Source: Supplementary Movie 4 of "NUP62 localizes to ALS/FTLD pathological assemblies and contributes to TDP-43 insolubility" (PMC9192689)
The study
The authors express fluorescently tagged TDP-43 and NUP62 in cultured human HEK293 cells and use live confocal imaging and photobleaching (FRAP) to ask how mobile these proteins are in different parts of the cell.

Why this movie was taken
It is the nuclear reference for FRAP measurements made on cytoplasmic structures in other cells. Green is eGFP-TDP-43 (wild type) in the nucleus, in a single panel. A chosen region was bleached for 500 ms at 50% laser power; the caption puts the bleach at 2.83 s, after a few baseline frames. The bleached region is not marked in the two frames seen. Confocal, 60x oil objective; 244 frames, about 0.5 s apart, printed clock 0.10 s to 2 min 2.38 s. Scale bar 5 µm. Whether this cell also carries mRuby-NUP62 is not stated for the movie; no red channel is visible in the two frames seen.

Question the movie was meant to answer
What happens to the nuclear eGFP-TDP-43 signal, in the bleached region and elsewhere in the nucleus, over the two minutes after bleaching?

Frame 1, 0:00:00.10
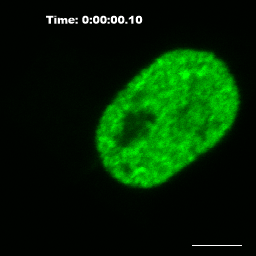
This is the nucleus of a living HEK293 cell expressing eGFP-TDP-43, an RNA-binding protein with two RNA-recognition motifs and a disordered, self-associating C-terminal tail. From other work, TDP-43 is imported through nuclear pores by importins and kept largely nuclear, partly by binding GU-rich stretches of nascent RNA, where it regulates splicing. In ALS/FTLD it is lost from the nucleus and aggregates in the cytoplasm.

The bleach will permanently darken the eGFP in one region without removing the protein, so any refilling must come from unbleached molecules moving in. Its speed reports diffusion slowed by transient RNA and protein binding, while a lasting deficit would point to an immobile fraction or to a nuclear pool partly used up by the bleach.

At 0.10 s, before the bleach, TDP-43 is in its normal nuclear state: it fills the nucleoplasm, and the surrounding cytoplasm is almost empty of signal. It forms a fine, uneven mesh with slightly richer patches, probably reflecting RNA-rich space between denser chromatin, and no large, discrete aggregates. The large, irregular TDP-43-poor area is most likely a nucleolus, and the smaller one nearer the nuclear edge may be another. Because both precede the bleach, neither should be mistaken for its effect.

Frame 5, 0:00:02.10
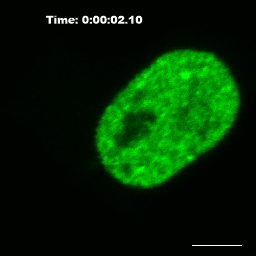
The nuclear TDP-43 pool is at steady state in these last moments before the bleach. The mesh, the nucleolus-like gaps and the near-empty cytoplasm all persist over 2 s. The whole nucleus loses only about 1-2% of its signal, so imaging costs a little eGFP from the start, but a large sudden drop can be credited to the bleach pulse.

A stable pattern does not mean stationary molecules. TDP-43 may be swapping quickly between RNA-bound and free states while the sites that concentrate it stay put, and only the bleach can tell these apart.

One compact TDP-43-rich focus, about a micrometre across, holds its place throughout, so it is a real structure rather than noise. A smaller one sits against the nuclear envelope across the nucleus. Either may be an RNA-containing body. TDP-43 can join paraspeckles, but overexpressed TDP-43 tends to disperse them in other cells (PMC13086584), so that identity is only a guess. The broad, mildly TDP-43-poor zone across the nucleus from the main gap also persists, perhaps a nucleolus partly out of focus, and it too predates the bleach, as does a narrow TDP-43-poor slit beside the compact focus.

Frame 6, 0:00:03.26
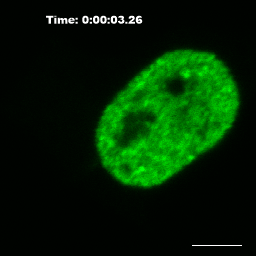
The bleach pulse has just destroyed the eGFP on nearly all the TDP-43 in a patch of nucleoplasm roughly 2 µm across, beside the compact TDP-43-rich focus. The patch was ordinary mesh at 2.10 s and is now at least as dark as the main nucleolus-like gap. The protein is presumably still there, only unlabelled, so this is not a new body or a loss of TDP-43.

The hole still stands out within about half a second of the pulse. Free GFP would largely cross this distance in tens of milliseconds, so TDP-43 is probably being slowed by binding to RNA and to other proteins.

Its margin is graded, and the nearby nucleoplasm is somewhat dimmer. Mobile TDP-43 may have exchanged across the edge during the pulse, though stray bleaching light would look similar. The adjacent focus has also dimmed, by either route. Farther away, the mesh, gaps and nuclear outline persist, leaving a large fluorescent pool to refill the hole.

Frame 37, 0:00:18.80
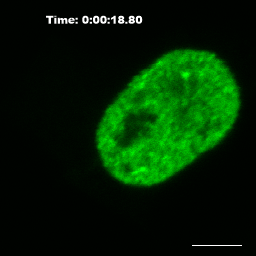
Unbleached TDP-43 is moving into the bleached patch from the surrounding nucleoplasm, so much of the TDP-43 here is mobile, but the refilling is only about half done. Relative to the whole nucleus, the patch rises from about 19% of its pre-bleach level just after the pulse to 37% by 7 s and about 55% by 18.80 s, its edge blurring as it becomes shallower. The rise is quick at first and then slows. Refilling over many seconds fits diffusion repeatedly interrupted by binding to RNA and partner proteins; the slow part may reflect longer-bound molecules or supply from farther off, which cannot yet be separated from an immobile fraction.

The main nucleolus-like gap stays dark, as expected if mobile TDP-43 is excluded or not retained there. The neighbouring focus regains most of the brightness it lost by about 14 s, while the dimmed nucleoplasm around it does not brighten. TDP-43 probably exchanges through this body while its scaffold persists, although a small focal shift could contribute.

The pulse cost this optical section about a tenth of its signal, mostly in and around the patch. The nucleoplasm farther off has lost only a few per cent so far, so the reservoir is large but not untouched.

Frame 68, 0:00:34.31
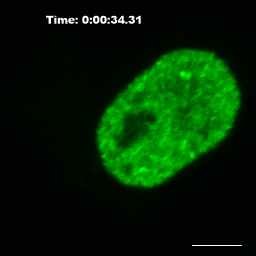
TDP-43 keeps exchanging between the bleached patch and the rest of the nucleus, and the re-mixing is well advanced but unfinished. By 34.31 s the patch has climbed from about 55% to 66% of its pre-bleach share of the nuclear signal. It is hard to tell by eye from natural TDP-43-poor mesh, yet it was a richer-than-average region before the pulse, so a real deficit remains. The slower climb fits both longer-bound molecules and supply from increasingly distant nucleoplasm, which has itself dimmed a few per cent since the pulse, partly from imaging.

The compact focus stays bright but changes shape: a single spot until about 24 s, it lengthens and is two-lobed from about 29 s onward. The body may be remodelling, or a neighbouring one may have drifted into the optical section; a single plane cannot separate these. The small focus at the nuclear edge, present before the bleach, had softened by 18.80 s and is distinct again from about 21 s. It lies far from the bleach, so a slight movement through the optical section is more likely than loss and reassembly.

The nucleolus-like gap stays TDP-43-poor and the cytoplasm nearly empty, so nuclear retention is unchanged.

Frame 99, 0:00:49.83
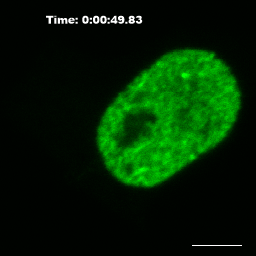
TDP-43 is still refilling the bleached patch, so the nuclear pool has not reached a plateau. Its share of the nuclear signal rises from about 66% to 73% of the pre-bleach value over these 15 s, more than texture changes produce elsewhere in the nucleus. Meanwhile the farther nucleoplasm loses another two per cent or so. Some of that is imaging loss, but a drop far away as the patch fills is what exchange of bleached for unbleached TDP-43 should give. It is too early to call the remaining deficit immobile.

The compact focus beside the patch is two-lobed until about 45 s, then draws back to mainly one spot by 49.83 s. This reversal weakens the idea of lasting remodelling and fits better with two small neighbouring bodies jostling or shifting through the optical section. The fine mesh also rearranges locally, probably through slight chromatin motion or focal drift.

The nuclear edge nearest the main gap loses its slight outward bulge by about 45-50 s, a subtle change in envelope shape. The nucleolus-like gap keeps its shape and stays dark, so TDP-43 still does not accumulate there despite being mobile all around it.

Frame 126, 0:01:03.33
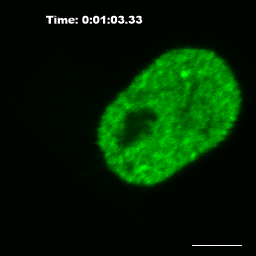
Labelled TDP-43 continues to seep into the bleached patch, now slowly: about 73% to 77% of its pre-bleach share by 1:03.33. The steep part of the exchange is over, but the pool is not fully mixed, since the nucleoplasm far from the patch remains a few per cent richer than the nuclear average and keeps dimming slightly.

The architecture that TDP-43 fills also becomes easier to see. A thin TDP-43-rich strand stands out more below the compact focus from about 54 s, beside the narrow TDP-43-poor slit. The slit was there before the bleach, and its depth hardly changes, so it is not a bleach remnant; it is more likely dense chromatin bordering an RNA-rich channel. The strand lies between it and the patch, so refilling there may help bring it up. A richer streak bordering the nucleolus-like gap breaks up into mesh, probably through chromatin movement or a slight focal change.

The focus remains mainly a single spot, and the one at the nuclear edge also persists, so both outlast the exchange of TDP-43 around them.

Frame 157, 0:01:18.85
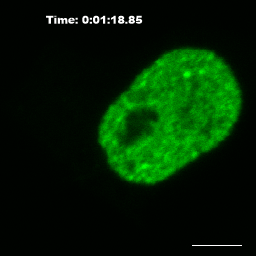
TDP-43 exchange is still slowly closing the deficit: the bleached patch rises from about 77% to 82% of its pre-bleach share by 1:18.85, while the farther nucleoplasm dims by another one to two per cent. A slow phase this long fits TDP-43 that is held up repeatedly, or must come from far across the nucleus, better than a large permanently fixed fraction. The thin TDP-43-rich strand and neighbouring slit below the compact focus persist, the strand varying in sharpness from moment to moment.

The nuclear edge nearest the main gap, already flattened, bends inward into a shallow indentation from about 1:07 and deepens slowly. Cytoskeletal forces or slight cell movement may be bending the envelope; TDP-43 shows no visible leak into the cytoplasm there.

A second small focus stands out beside the compact one by 1:18.85, at a site that was mildly TDP-43-rich earlier, while a richer patch near the small gap briefly tightens into a spot, then spreads again. TDP-43 may be gathering locally, but bodies moving through the optical section would look the same. The nucleolus-like gap remains TDP-43-poor.

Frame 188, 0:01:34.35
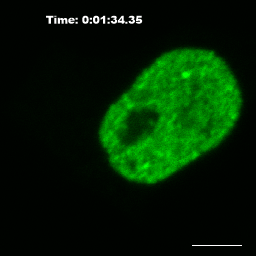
The TDP-43 pool is close to evenly mixed, and exchange has almost stopped showing. The bleached patch rises only from about 82% to 85% of its pre-bleach share, a gain no larger than natural texture shifts, so this stretch alone cannot prove further recovery. The nucleus as a whole dims by about one per cent, probably mostly from continued imaging.

The small bodies behave differently within this shared pool. The compact focus persists, while its small neighbour fades into the mesh by about 1:26.84. TDP-43 may have dispersed from that site, but a body leaving the optical section would look the same. The focus at the nuclear edge stays distinct with only slight fluctuations, and the patch near the small gap gathers into a spot again. This suggests local motion or focal shifts more than steady aggregation.

The main nucleolus-like gap stays TDP-43-poor, although a small tongue of signal becomes clearer at its inner margin from about 1:26.84, perhaps nucleoplasm folding along an uneven nucleolar surface. The envelope indentation deepens slightly without visible leakage into the cytoplasm.

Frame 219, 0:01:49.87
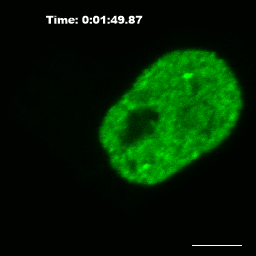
Labelled TDP-43 edges a little further into the former bleached patch, to about 88% of its pre-bleach share, as the distant nucleoplasm slowly loses signal; most of the re-mixing is over. The nuclear structures it fills keep shifting. The thin TDP-43-rich strand below the compact focus, faint around 1:34-1:40, is clear again from 1:44.86 onward. The TDP-43-poor slit beside it keeps its depth throughout. A bleach deficit should only fade as labelled molecules arrive, so a gap of constant depth is better explained by lasting local architecture, probably dense chromatin beside an RNA-rich channel, while the strand's changes fit small movements through the optical section.

The compact focus broadens, becomes roughly triangular by 1:41.86, then flattens into a short bar by 1:49.87. The body may be deforming or turning, or a close neighbour may be coming back into focus. Its changing outline hints at a flexible assembly, but does not show fusion or growth.

The richer patch near the small gap remains, and the nuclear-edge focus sharpens again. The envelope indentation now reaches about half a micrometre. TDP-43 remains sparse in the nucleolus-like gap and cytoplasm, with no spreading aggregation.

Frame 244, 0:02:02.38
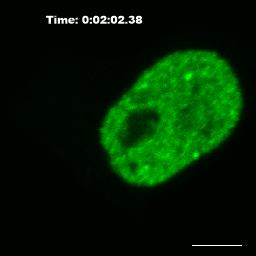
The nuclear TDP-43 pool ends the movie nearly mixed, with no clear further gain in the former bleached patch, now at about 89% of its pre-bleach share. Half of the refilling seen took about 15 s and nine-tenths took over a minute, so most nuclear TDP-43 is mobile but far slower than a freely diffusing protein. The last tenth may be an immobile fraction, unfinished mixing, since distant nucleoplasm is still slightly richer, or changed local texture. That makes this nucleus a mobile reference for slower TDP-43 elsewhere. Its overall signal has fallen by about 7% since just after the pulse, consistent with slow imaging loss.

The small bodies keep changing while the pool does not. The compact focus goes from bar to triangle by 1:51.87 and ends as a slightly tilted, tapered spot, as the strand below it fades. Flexible remodelling or a slight focal shift could do this. The nuclear-edge focus rounds up and is at its most distinct, whereas the richer patch near the small gap spreads into mesh. TDP-43 remains sparse in the nucleolus-like gap and cytoplasm, with no visible aggregation or nuclear loss beyond the dimming.

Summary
TDP-43 is kept largely nuclear by importin-driven import and RNA binding, according to other work. Here eGFP-TDP-43 filled the nucleoplasm as a fine mesh, was sparse in nucleolus-like gaps and the cytoplasm, and was richer in a compact focus and a smaller one at the nuclear edge. The pattern was stable until the bleach at 2.83 s. By 3.26 s a patch about 2 µm wide had lost nearly all its signal, the adjacent focus had dimmed, and the whole section had lost about a tenth of its signal. Unbleached TDP-43 then moved in: relative to the whole nucleus, the patch rose from about 19% of its pre-bleach level to 55% by 18.80 s, 73% by 50 s, 82% by 1:19 and 89% at the end. This is much slower than free GFP would be expected to move, probably because TDP-43 repeatedly binds RNA and partner proteins. The compact focus regained most of its lost brightness by about 14 s and persisted. Strands and small foci shifted in sharpness, and the envelope flattened from about 45 s and indented from about 1:07. No spreading aggregation or leak into the cytoplasm appeared by 2:02.38.

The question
Nuclear TDP-43 refilled the bleached region from the unbleached pool in a quick and then a slow phase: half of the rise took about 15 s, and nine-tenths took nearly 80 s. There was no plateau at 35–50 s, though little change can be resolved after about 1:50. Elsewhere the nucleus dimmed. The nucleoplasm far from the patch lost about 12% between the pulse and the end, and the whole nucleus about 7%. An unbleached nucleus in the companion condensate movie lost about 5% over the same time, so imaging probably explains much of the loss, and exchange with the bleached patch the rest. The movie answers clearly that most nuclear TDP-43 is mobile: compare 2.10, 3.26, 18.80, 49.83 and 122.38 s. It does not settle whether the last tenth is immobile, still mixing or changed texture. These are display values from one cell, with the brightest points clipped, so rates need raw intensities and more cells. As a contrast, the bleached core of the cytoplasmic NUP62:TDP-43 condensate in the companion movie regained only about a twentieth of its lost TDP-43 signal in two minutes.

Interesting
First, the compact focus regains signal quickly and stands out more at the end than at 0.10 s, mainly because the nucleoplasm around it stays dimmer rather than because it brightens. TDP-43 may exchange through a lasting RNA-containing body. In other HEK293 work, regions with TDP-43 foci recover more slowly than nucleoplasm (PMC8445024), and overexpressed TDP-43 tends to disperse paraspeckles in other cells (PMC13086584), so a paraspeckle is not the obvious identity. I am moderately confident about exchange, but not about identity. Bleaching the whole focus while imaging NEAT1 RNA or NONO in z-stacks would test both.

Second, refilling has a quick part over several seconds and a slow part over about a minute. The slow part could be tightly bound TDP-43, or simply the time needed to draw molecules from across the nucleus. I am confident of the two paces but not of the cause. Bleaching patches of different sizes, and an RNA-binding mutant, would separate diffusion from binding.

Third, the envelope beside the main gap flattens from about 45 s and indents by about half a micrometre, while the nuclear section shrinks by about 4% and the gap's section grows by about a fifth. Cytoskeletal force may be deforming the nucleus, but a slight change of focal plane could produce the area changes. The indentation is fairly certain; its cause and the link are guesses. Imaging lamin and a nucleolar marker in z-stacks with and without actin or microtubule inhibitors would test this.

